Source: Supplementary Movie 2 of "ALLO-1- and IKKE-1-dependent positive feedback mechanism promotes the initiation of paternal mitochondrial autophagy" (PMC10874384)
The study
In C. elegans, mitochondria brought in by the sperm are removed from the embryo by selective autophagy. The authors film this in living, levamisole-immobilised adult hermaphrodites and test what the autophagy adaptor ALLO-1 (isoforms a and b) and its binding partner, the kinase IKKE-1, do in it.

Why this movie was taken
It compares GFP-ALLO-1b in wild type and in the ikke-1(gk1264) deletion mutant. Title cards introduce the sequences; wild type comes first. Green: GFP-ALLO-1b, expressed in the germline/oocyte. Magenta: paternal mitochondria (HSP-6-mCherry, made under a sperm-specific promoter). In the mutant sequence, the left panel is the merge and the right panel GFP only; each has a boxed inset that appears to enlarge the small box (the wild-type layout is presumably the same). Spinning-disk confocal maximum projections, one every 15 s; printed clock in seconds, with 0 s at sperm–oocyte contact; the mutant sequence ends at 1215 s. Scale bar 10 µm. Gut granules outside the egg can also give signal.

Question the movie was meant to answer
Where and when does GFP-ALLO-1b signal appear relative to paternal mitochondria, how does its intensity change over time, and does this differ without IKKE-1?

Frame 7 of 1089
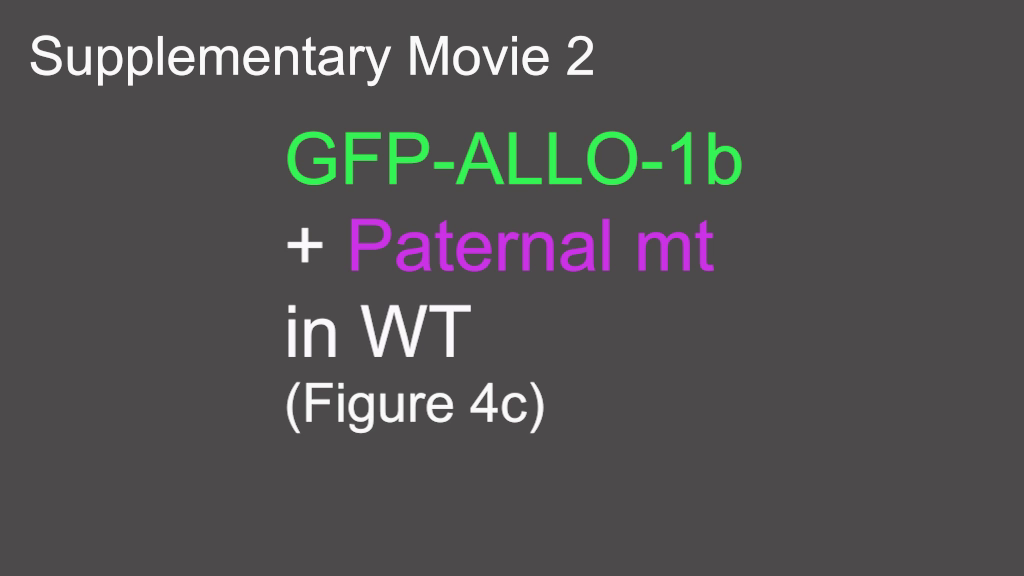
The newly fertilised C. elegans egg has to deal with two sets of mitochondria: its own, and the few dozen or so carried in by the sperm. Earlier work shows that the embryo destroys the paternal set by allophagy, so that only maternal mitochondrial DNA is inherited. In adult hermaphrodites, each oocyte is ovulated into the spermatheca, meets a sperm there, and passes into the uterus while completing meiosis. ALLO-1, already present in the oocyte cytoplasm, gathers on the sperm-derived organelles and binds the worm's LC3/GABARAP protein LGG-1, linking this cargo to a growing autophagosome membrane. IKKE-1, a TBK1/IKKε-family kinase, binds ALLO-1 and is needed for efficient clearance; by analogy with TBK1 and mammalian adaptors, it probably strengthens adaptor assembly on the cargo.

Here GFP-ALLO-1b reports where the maternal adaptor collects, and HSP-6-mCherry, made only in sperm, marks the paternal mitochondria. Comparing wild type with ikke-1 mutants asks whether ALLO-1b needs the kinase to reach the mitochondria at all, or to build up once there.

No cell is visible yet: this title card only announces the wild-type sequence, so the state of the egg and any recruitment remain unknown.

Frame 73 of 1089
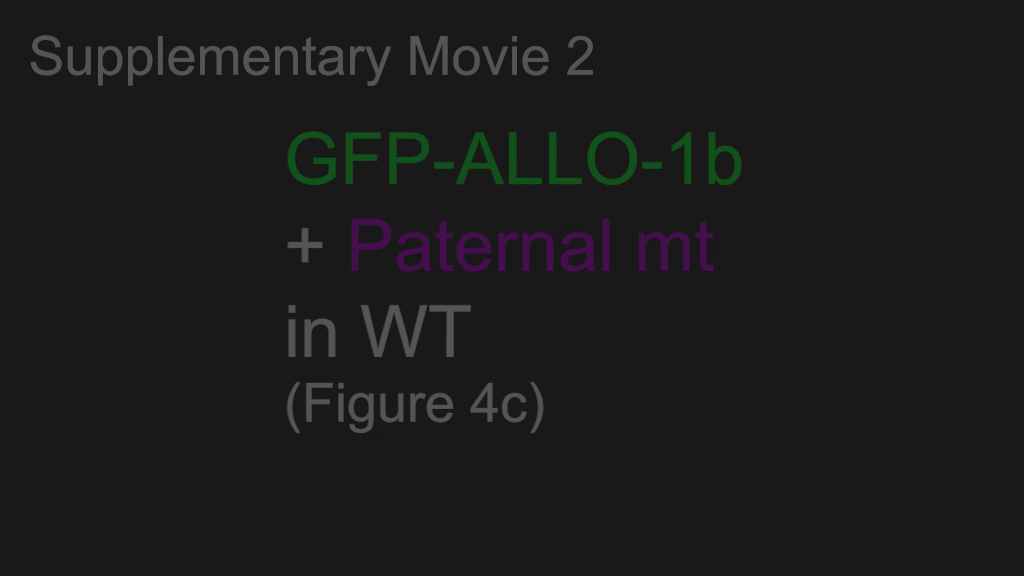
The egg has still not come into view: the wild-type title card is simply fading out, so its dimming says nothing about GFP-ALLO-1b or the paternal mitochondria, and no biological time has been sampled yet.

When the wild-type egg appears, the informative comparison will be between ALLO-1b spread through the egg cytoplasm and ALLO-1b concentrated on the HSP-6-mCherry-marked mitochondria. Because the adaptor is supplied by the oocyte and the cargo by the sperm, the two can meet only once sperm contents enter the egg. A delay between sperm contact and local GFP build-up would therefore suggest that the mitochondria must first be exposed to the cytoplasm or marked in some way, or that the adaptor must be activated. A gradual rise after first arrival would instead point to continued adaptor assembly, the step where IKKE-1 probably acts.

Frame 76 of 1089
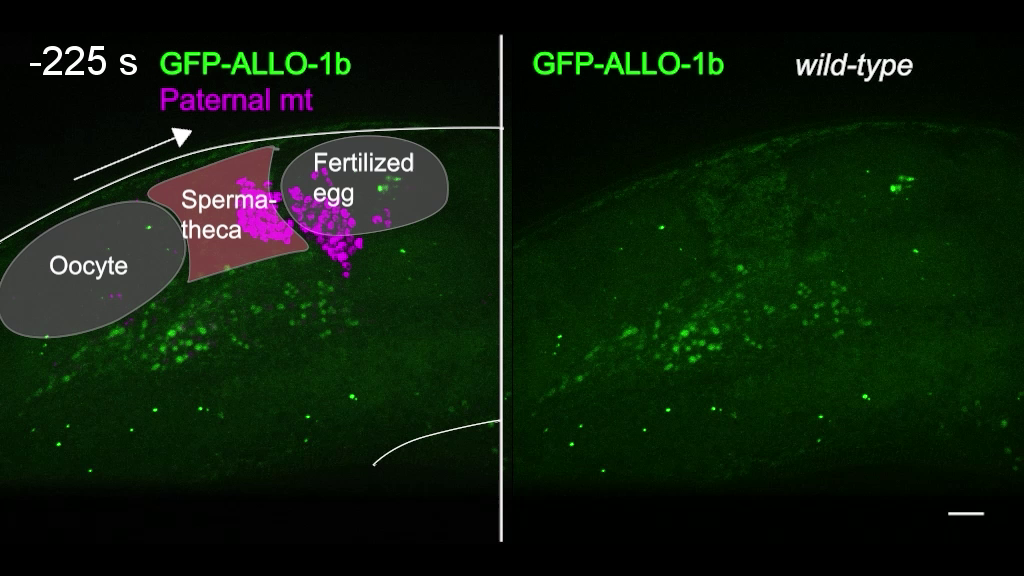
The wild-type oocyte is waiting next to the spermatheca 225 s before sperm contact, so adaptor and cargo are still in separate cells. HSP-6-mCherry fills the sperm packed at the uterine end of the spermatheca and others lying in or over the neighbouring uterus. Some of these sperm look like small rings, probably because their mitochondria surround the compact sperm nucleus. The GFP-only view shows no matching ALLO-1b on these sperm, as expected if the maternal adaptor cannot reach mitochondria still enclosed by the sperm plasma membrane.

The oocyte shows only weak, diffuse GFP and no cluster, which gives the baseline. The older, already fertilised egg contains a tight group of bright GFP spots. These are probably ALLO-1b on the paternal mitochondria it received earlier, although overlap with mCherry is not clear at this scale. The many round GFP-channel granules below the spermatheca are probably gut granules, not recruitment. The arrow marks the oocyte's coming route through the spermatheca into the uterus.

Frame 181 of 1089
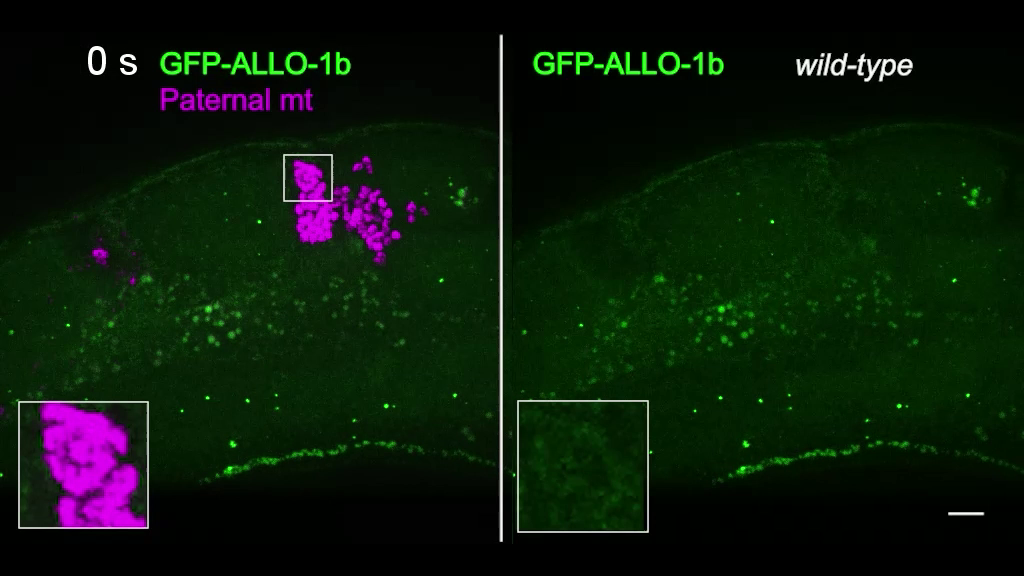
The wild-type oocyte has now been ovulated, and by the printed clock it has just touched sperm, yet ALLO-1b has not responded. As ovulation approaches contact, the sperm in the spermatheca go from a broad cluster to a narrower, taller band toward the uterine end. This happens almost entirely in the last minute, when the group shrinks from roughly 19 to 11 µm wide. The incoming oocyte probably pushes them there as contracting sheath cells drive it in.

The inset shows HSP-6-mCherry in a rosette at the contact site, but at about 6 µm it is roughly twice the width of one sperm. It is therefore more likely several packed sperm than the mitochondria of one. Isolated sperm about 3 µm wide with pale centres remain the better evidence that mitochondria surround the nucleus.

The matching GFP inset holds only weak, diffuse signal, so contact alone does not recruit the adaptor at once. That fits mitochondria still sealed inside the sperm, although fusion itself cannot be seen and the fertilising sperm is hard to single out. This sets the baseline for timing recruitment. The older egg keeps its bright GFP group, so the reporter can clearly form detectable clusters in this animal.

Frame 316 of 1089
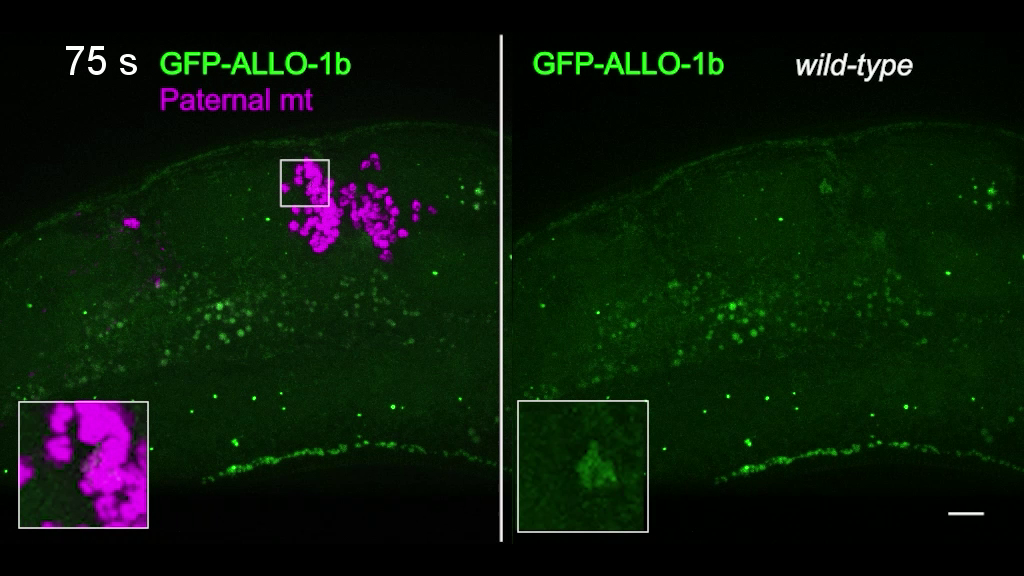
Maternal ALLO-1b is now collecting on cargo from a single sperm, within about half a minute of contact. No distinct cluster stands out at 15 s, but a faint GFP patch, marked by the arrowhead, appears at the contact site by 30 s. By 75 s it is an irregular cluster a few micrometres across, about 1.7 times brighter above the cytoplasm, lying over HSP-6-mCherry and also visible without magnification. Neighbouring sperm, just as rich in mitochondria, stay GFP-negative, so the cluster probably identifies the fertilising sperm that could not be singled out before. Its contents have presumably entered the oocyte by membrane fusion, although fusion itself is not resolved.

Such speed fits a ready-made oocyte pool of adaptor binding newly exposed organelles, with little time for new protein synthesis. The continued rise suggests that more adaptor keeps arriving, but cannot show whether IKKE-1 is driving it. Because this is a projection and sperm crowd the site, overlap with mitochondria remains provisional; sperm membranous organelles, also ALLO-1 targets in earlier work, could contribute.

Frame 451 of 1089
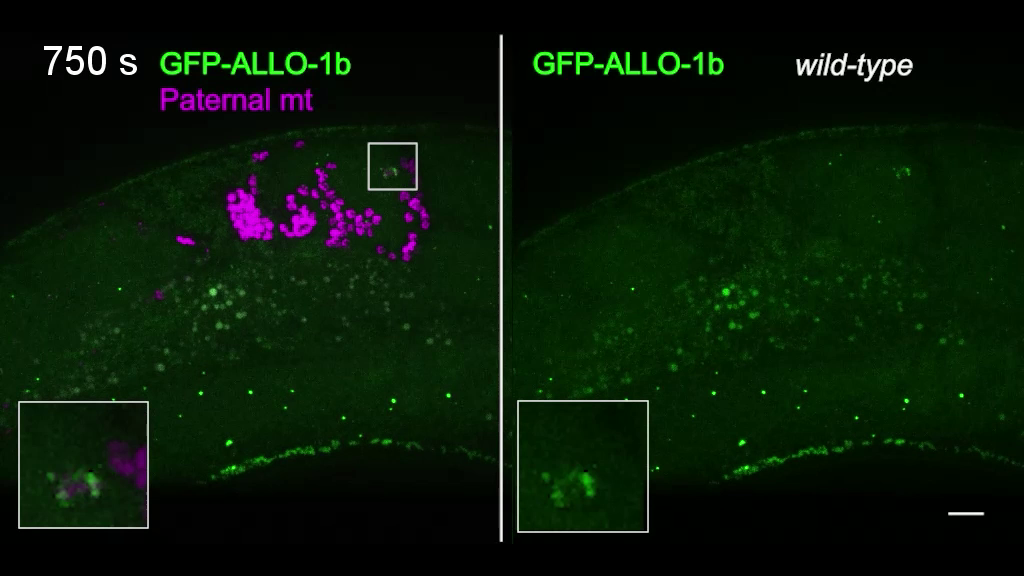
ALLO-1b keeps building up on the fertilising sperm's mitochondria while the egg is moved into the uterus. Its peak above the cytoplasm rises about 2.6-fold between 75 and 180 s, and from about 225 s the cluster is too bright for the display to register further growth. By 180 s it is compact, overlaps HSP-6-mCherry and lies beside GFP-negative sperm. This strengthens the earlier, provisional overlap: the adaptor selects mitochondria inside the egg and ignores equally rich ones outside it. The gradual rise fits continued adaptor assembly after first arrival, probably helped by IKKE-1, though wild type alone cannot show that.

By 300 s sperm line the egg's flanks as it passes through, and by 405 s many have regrouped behind it in the spermatheca, while the older egg's cluster has been displaced out of view. The cargo travels with the new egg as one local group. ALLO-1b is absent from the box at 405 s, bright at 510 s, then faint at 630 s, absent around 675 to 720 s and faint again at 750 s. HSP-6-mCherry in the cluster weakens too, so movement out of the imaged depth is likelier than repeated adaptor release. At 750 s small GFP spots flank residual mCherry; clearance cannot be inferred.

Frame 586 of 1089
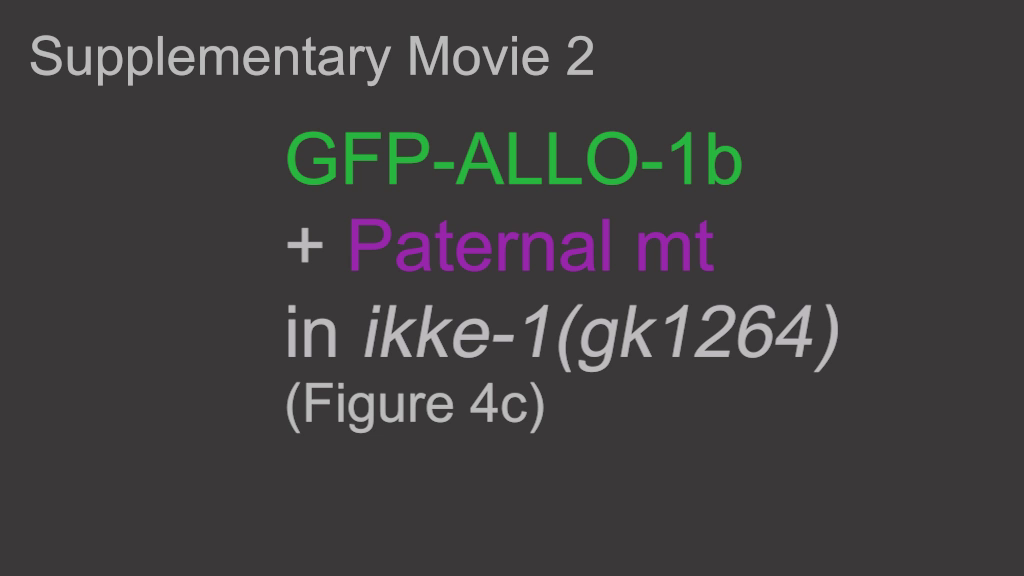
In wild type, ALLO-1b stays on the fertilising sperm's mitochondria for over 20 minutes after contact. The faint cluster of 750 s is bright again by 855 s, which supports the earlier reading that it had drifted out of the imaged depth and had not shed its adaptor. At 855 s ALLO-1b forms lobes around a centre that contains HSP-6-mCherry, and at 1080 s a partial ring around a dark centre. The first looks like adaptor wrapping a compact group of mitochondria. The second fits mitochondria arranged around the sperm nucleus, where in other work they form a cloud during meiosis [PMC11288632]. Individual organelles are not resolved.

The signal dips around 945 s, partly recovers by 975 s, and shrinks and dims from about 1300 s to the last exposure at 1380 s. Earlier dips were reversible, so these swings reveal neither further build-up nor loss. The paternal mitochondria remain one local group, with HSP-6-mCherry overlap persisting. Neighbouring sperm lie across the projection, so clearance cannot be judged; in other work it is completed later, in the embryo.

The title card now introduces ikke-1(gk1264). If IKKE-1 is needed for arrival, the 30 s patch should be missing or late; if for build-up, the patch should appear on time but stay weak.

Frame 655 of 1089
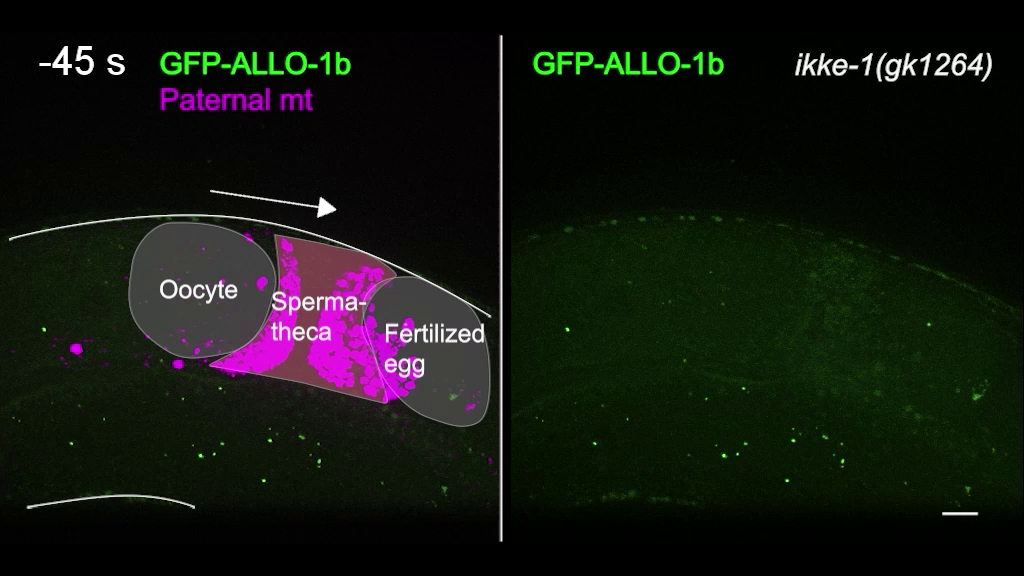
The ikke-1 mutant starts out much as wild type did: 45 s before sperm contact, the oocyte sits against the spermatheca, with maternal adaptor and paternal cargo still in separate cells. HSP-6-mCherry is strong in the stored sperm, which form one band along the oocyte-facing side and a larger group at the uterine end, partly overlying the fertilised egg. Cargo is therefore abundant without IKKE-1. The sperm stay GFP-negative, and the oocyte region shows only weak, diffuse ALLO-1b, the expected baseline.

The older fertilised egg gives the first hint about the kinase. A small, faint GFP patch lies beside a few HSP-6-mCherry spots, away from the packed sperm. If this is ALLO-1b on paternal mitochondria, the adaptor can gather there without IKKE-1 but perhaps builds up poorly, since wild type's older egg held a brighter group. The two eggs may differ in age and depth, however, and the signals are not clearly superimposed. The bright granules deeper in the body are probably gut granules.

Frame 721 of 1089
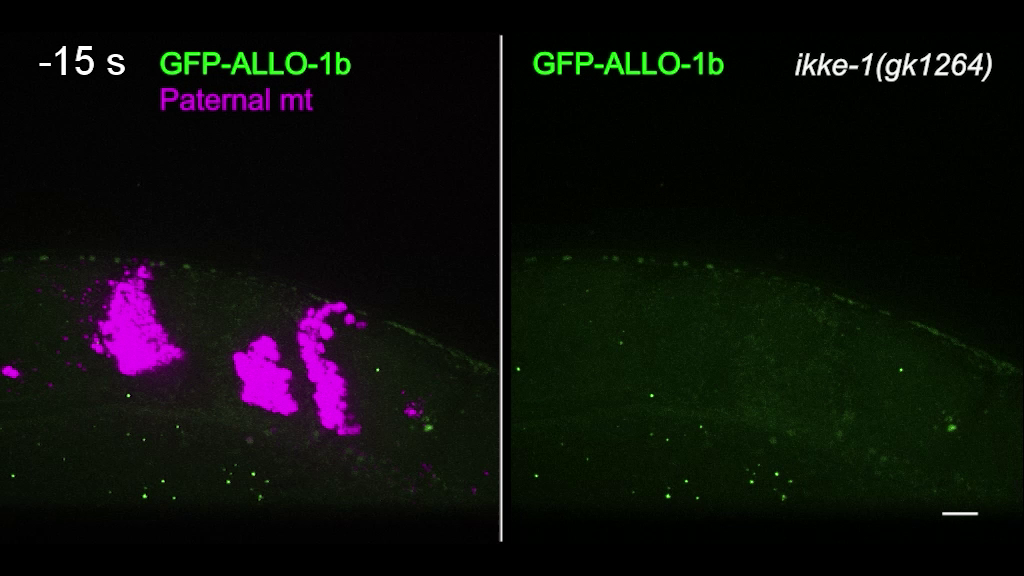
The ikke-1 mutant is ovulating, with the oocyte apparently entering the spermatheca shortly before sperm contact. In 30 s the two stored sperm populations become three: a large group on the ovary side, a compact middle group and a narrow column toward the uterus. The whole tissue also shifts, but the widening gap between the ovary-side group and the others is real rearrangement. The oocyte probably fills that gap, pushing some sperm ahead while others end up behind it. In other work, sheath contraction pulls the distal spermatheca over the oocyte, which could explain this.

No new ALLO-1b cluster appears, and the mitochondria-rich sperm remain GFP-negative, so the mutant matches wild type's pre-contact baseline. The older egg keeps its small GFP patch beside HSP-6-mCherry spots, but the two have swapped sides. Egg rotation or movement between exposures could explain that, so this patch remains weak evidence for recruitment without IKKE-1. The coming contact will be the cleaner test.

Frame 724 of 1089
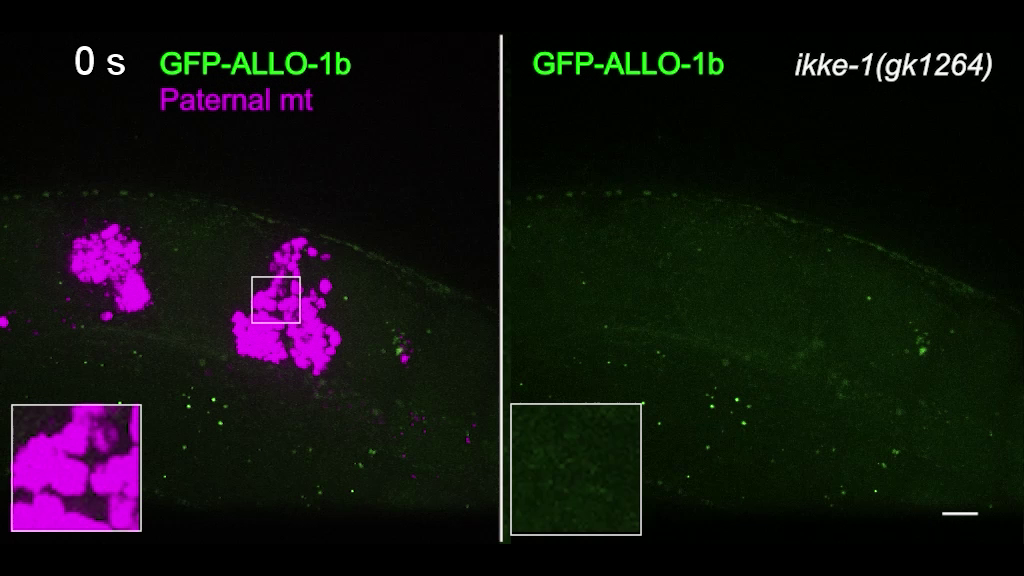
Ovulation in the *ikke-1* mutant has brought the oocyte to first sperm contact by the printed clock, and ALLO-1b has not responded, just as in wild type at 0 s. Allowing for a shift of the whole tissue, the middle sperm group is driven toward the uterus and meets the uterine-side column, while the gap behind it widens. This strengthens the idea that the entering oocyte fills that gap and pushes sperm ahead of it. The ovary-side group also loosens into separately visible sperm.

At the boxed contact site, HSP-6-mCherry-rich sperm are packed together, with one faint ring among them, but GFP there is only weak and diffuse. The fertilising sperm cannot be singled out, and its mitochondria are presumably still sealed inside it. Recruitment therefore starts from a matching baseline.

The older egg's GFP patch and mCherry spots have swapped sides again within 15 s, which favours movement between exposures over egg rotation.

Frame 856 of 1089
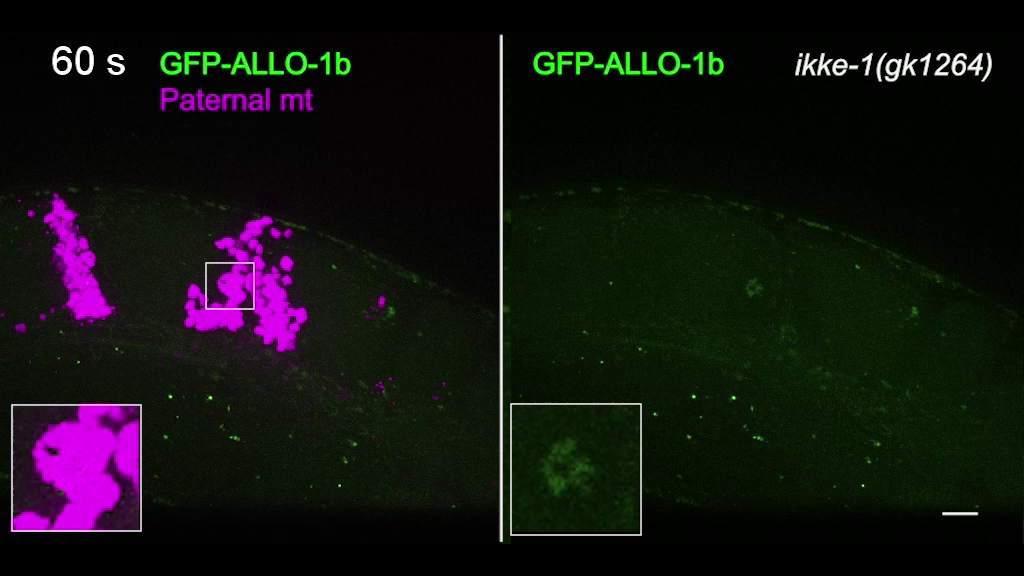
ALLO-1b reaches its cargo on schedule without IKKE-1. The mutant egg shows no cluster at 15 s, a faint GFP patch at the contact site by 30 s, and a clearer, roughly ring-shaped cluster by 60 s. Its brightness above the cytoplasm is about three-quarters of wild type's at both times. IKKE-1 is therefore not needed for arrival, and other features of the newly exposed organelles probably attract the adaptor. Early growth also occurs without it; whether build-up now stalls needs later times.

Mitochondrial overlap cannot be judged yet. The patch lies in a gap between HSP-6-mCherry-rich sperm at 30 s, stands clear of them at 45 s and sits under them at 60 s. In the older egg, the GFP patch and mCherry spots separate by up to about 9 µm and swap sides in the same exposures. The whole animal is jolting, so the two labels are probably recorded at slightly different positions. Wild type was much steadier. The ring fits cargo around the sperm nucleus. Neighbouring sperm show no GFP of their own, again pointing to a single sperm whose contents have presumably entered.

Meanwhile, the trailing sperm flatten from a rounded group into a narrow band, probably pressed between the oocyte's rear and the spermathecal wall.

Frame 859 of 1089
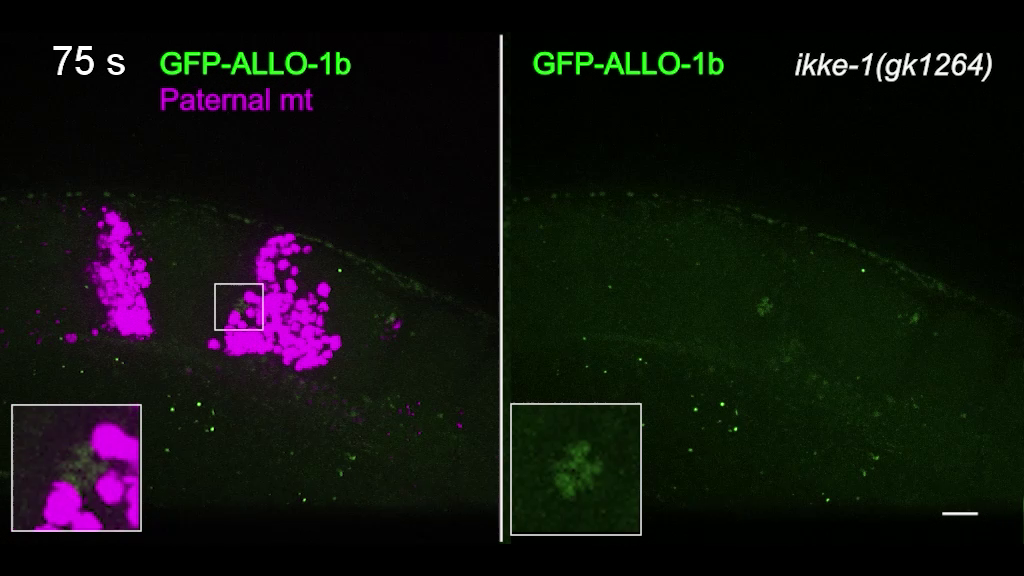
ALLO-1b stays gathered at the contact site in the *ikke-1* mutant egg, so the first assembly persists without the kinase. The cluster is slightly more compact and clumpier, and its pale centre is less obvious. Its GFP is only about a tenth brighter than at 60 s, but wild type also gained little in this same step, so it is no sign of a stall. The faint ring linked to mitochondria around the sperm nucleus needs more support.

The cluster now lies mostly in a gap between GFP-negative sperm, with little HSP-6-mCherry of its own visible. The older egg's mCherry spots have shifted relative to its GFP patch too, and the sperm jump about 12 µm in this step with the jolting animal. Displacement between the two recordings therefore probably hides the true overlap. ALLO-1b on sperm membranous organelles remains possible but has no positive support here.

The two uterine-side sperm columns close up and the trailing band moves nearer, probably reflecting the same whole-body movement as much as any action of the spermatheca.

